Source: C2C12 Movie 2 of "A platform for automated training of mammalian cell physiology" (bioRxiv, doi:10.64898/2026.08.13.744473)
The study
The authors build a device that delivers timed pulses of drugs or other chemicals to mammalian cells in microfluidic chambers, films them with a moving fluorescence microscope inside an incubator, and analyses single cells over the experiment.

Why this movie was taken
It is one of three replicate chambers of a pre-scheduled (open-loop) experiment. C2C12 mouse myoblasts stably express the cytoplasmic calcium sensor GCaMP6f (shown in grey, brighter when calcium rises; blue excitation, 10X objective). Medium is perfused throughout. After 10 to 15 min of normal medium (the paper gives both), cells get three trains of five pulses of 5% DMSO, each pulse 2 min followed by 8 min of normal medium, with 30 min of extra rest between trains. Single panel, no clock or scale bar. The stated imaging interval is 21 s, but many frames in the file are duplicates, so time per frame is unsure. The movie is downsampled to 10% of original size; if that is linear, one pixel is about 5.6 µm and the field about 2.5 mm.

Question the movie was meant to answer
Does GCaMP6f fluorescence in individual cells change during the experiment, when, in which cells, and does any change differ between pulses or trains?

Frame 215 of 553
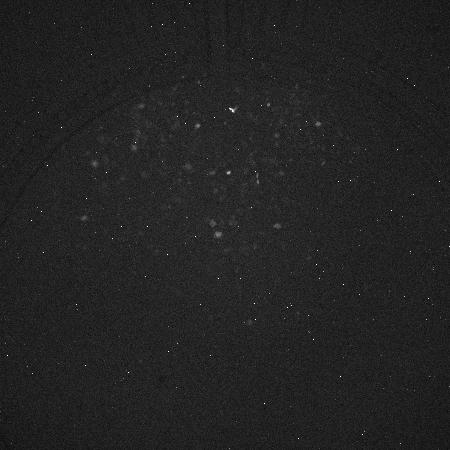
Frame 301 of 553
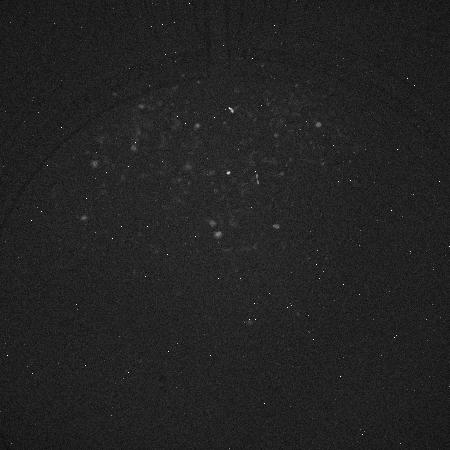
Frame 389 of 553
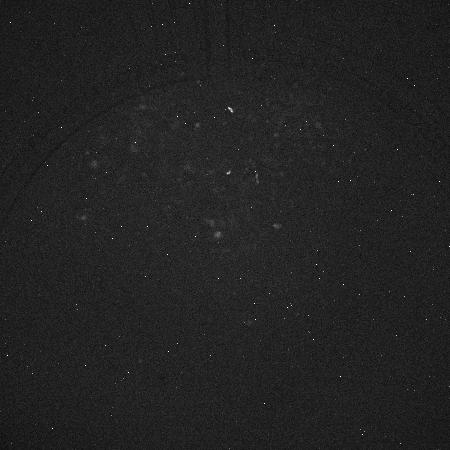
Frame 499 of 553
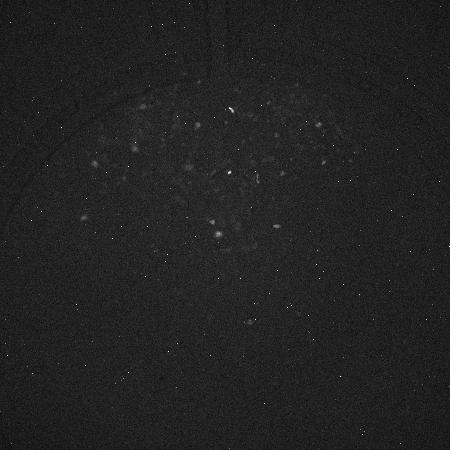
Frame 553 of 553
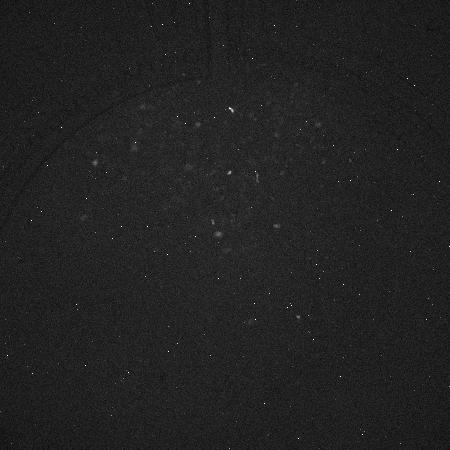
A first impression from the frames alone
A spiking myoblast appears to contract from a broad patch to a small compact body during train three. Through about frames 1 to 458 this cell is a soft patch similar in width to its neighbour. From about frame 474 it looks clearly smaller and better defined, and it stays so between pulses (489, 505, 521). By frames 537 and 553 it is a small point or short streak. The lower cell of the pair does not shrink in the same way in the same frames, so a general focus change is a poor explanation. The notes treat the pair as constant in size and do not mention this. Inference: the cell may be retracting, rounding before division, detaching or dying after repeated calcium spikes and osmotic steps. If so, its late spikes come from a cell in a different physiological state.

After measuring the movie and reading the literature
One muscle cell rounds up, possibly dividing
Near the end of the film one muscle precursor cell shrinks over about half an hour from a broad patch to a small ball, while still flashing with calcium, and then stretches to twice as long as wide in the last few minutes; this could be the start of cell division or a cell losing its grip, and the film stops before it can be decided.

What cannot be tested comes first: there is no DNA or membrane marker, no unstimulated chamber and no later film, and two separate daughter cells are not seen. The cause of this event stays open.

The observation itself is real, in one cell. The half-maximum area of the upper cell of the pair falls from 24 px2 (frames 401-408) to 6.4 px2 (frames 534-537), a near-circular body about 16 um across. Two corrections apply. Its size was not constant before; it was 15 px2 at frames 49-96. And focus improves in train three. Against the blurred second rest its area ratio is 0.28, lowest of 72 blobs (median 0.89); against the sharper frames 60-130 it is 0.45, versus 0.63-0.70 in three bright neighbours. Shrinkage beyond focus is thus about 1.5 to 2.5 fold. The lower partner holds steady while the focal cell keeps shrinking.

The signal becomes concentrated: peak brightness nearly triples, while the fitted total falls about 30%, against about 15% in neighbours. The cell exceeds three noise SD at 15 of 15 pulses, including the last one when round (1,261), though pulse 13 is marginal and train-three responses are about half those of train two. So it is probably alive, but perhaps not unchanged.

What the reader called a point or short streak is an ordered change: over about six minutes the ball stretches along one axis from an aspect ratio of 1.13 to 1.97 at constant area, while the two neighbours measured do not. Rounding, a short round phase and directed elongation is the order seen in a dividing animal cell. I put mitosis at 45%, narrowly first. The profile along the streak has no dip.

Retraction or detachment follows at 40%. A Movie 1 cell condensed more than fivefold, stayed compact, flashed at frame 416 and vanished by 418. A Movie 3 cell elongated after being round for too long for mitosis. The full sequence appears in 0 of 3 other movies; a round PC-3 cell does separate into two bodies.

The paper does not describe this. Fig. 8A shows the cell once, still broad. The authors set aside rounding as a cause of rising peaks from the flat mean rest signal. One cell whose responses fell as it rounded does not challenge that result.

Mitotic rounding, C2C12 division and DMSO-evoked calcium release are each known. What remains is a note on one cell: its late responses come from a rounded state of undecided cause. Full-resolution frames and later images would settle it.

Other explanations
1. Retraction or partial detachment, with the streak a tilted or half-released cell. About 40%. For: Movie 1 cell (163,133) condensed from 26 to 4.5 px2 with fitted signal roughly kept, stayed compact about 170 frames, flashed at frame 416 and was gone by 418, during the first pulse of train three; focal responses halve in train three. Against: that cell was slower and showed no directed elongation.
2. Early apoptosis or rupture. About 7%. For: about 30% lower fitted signal. Against: pulse responses persist, no fragments, no sustained rise.
3. Focus change. About 4% as the main cause; it contributes 30-37% narrowing in three neighbours, which do not elongate.
4. Contraction then polarisation or migration. About 4%; the Movie 3 cell (338,166) shows a compact C2C12 cell can elongate.

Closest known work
Nearest opened: PMC8718804. PC3 cells under blue light, mitosis timed from rounding to two cells, example 60 min. Same rounding readout; differs in cell line, no calcium, no DMSO, and there the split is seen. Left as new: only that one C2C12 cell still answers DMSO while round.
PMC7758162 (opened): states store-operated entry is completely inhibited in mitosis, so signals likely come from stores; compatible with a spike in a round cell; no DMSO, no myoblasts.
PMC10706453 (opened): 0.5% DMSO releases ER calcium in astrocytes, biphasic; 1% gives no shape change. Here 5%, pulsed, myoblasts.
PMC6233481 (opened): C2C12 tracking data with mitotic, apoptotic and 'Apoptotic/Mitotic' labels; such events are routine in C2C12 films.
PMC7423972 (mitotic rounding review) and PMC7665045 (neurotransmitter-evoked calcium entry in single mitotic cells): abstracts only.

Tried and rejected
Focus as sole cause: rejected on neighbour areas and on absence of elongation in neighbours, though it contributes 30-37%. Pixel-identical frames: none. Fading making the patch look smaller: rejected, peak brightness rises from about 28 to 82 counts while neighbours rise about 1.3 fold. Movie 3 (338,166) as division control: rejected, round too long. Movie 1 blob (145,148), ratio 0.33: rejected, looks like overlapping cells and its flux falls by more than half. Other low-ratio main-movie fits (254,120; 323,162; 267,102; 172,104): dim, and the first two jump between sizes. Whether reliable spikers shrink more often: not testable, too few clear cases.

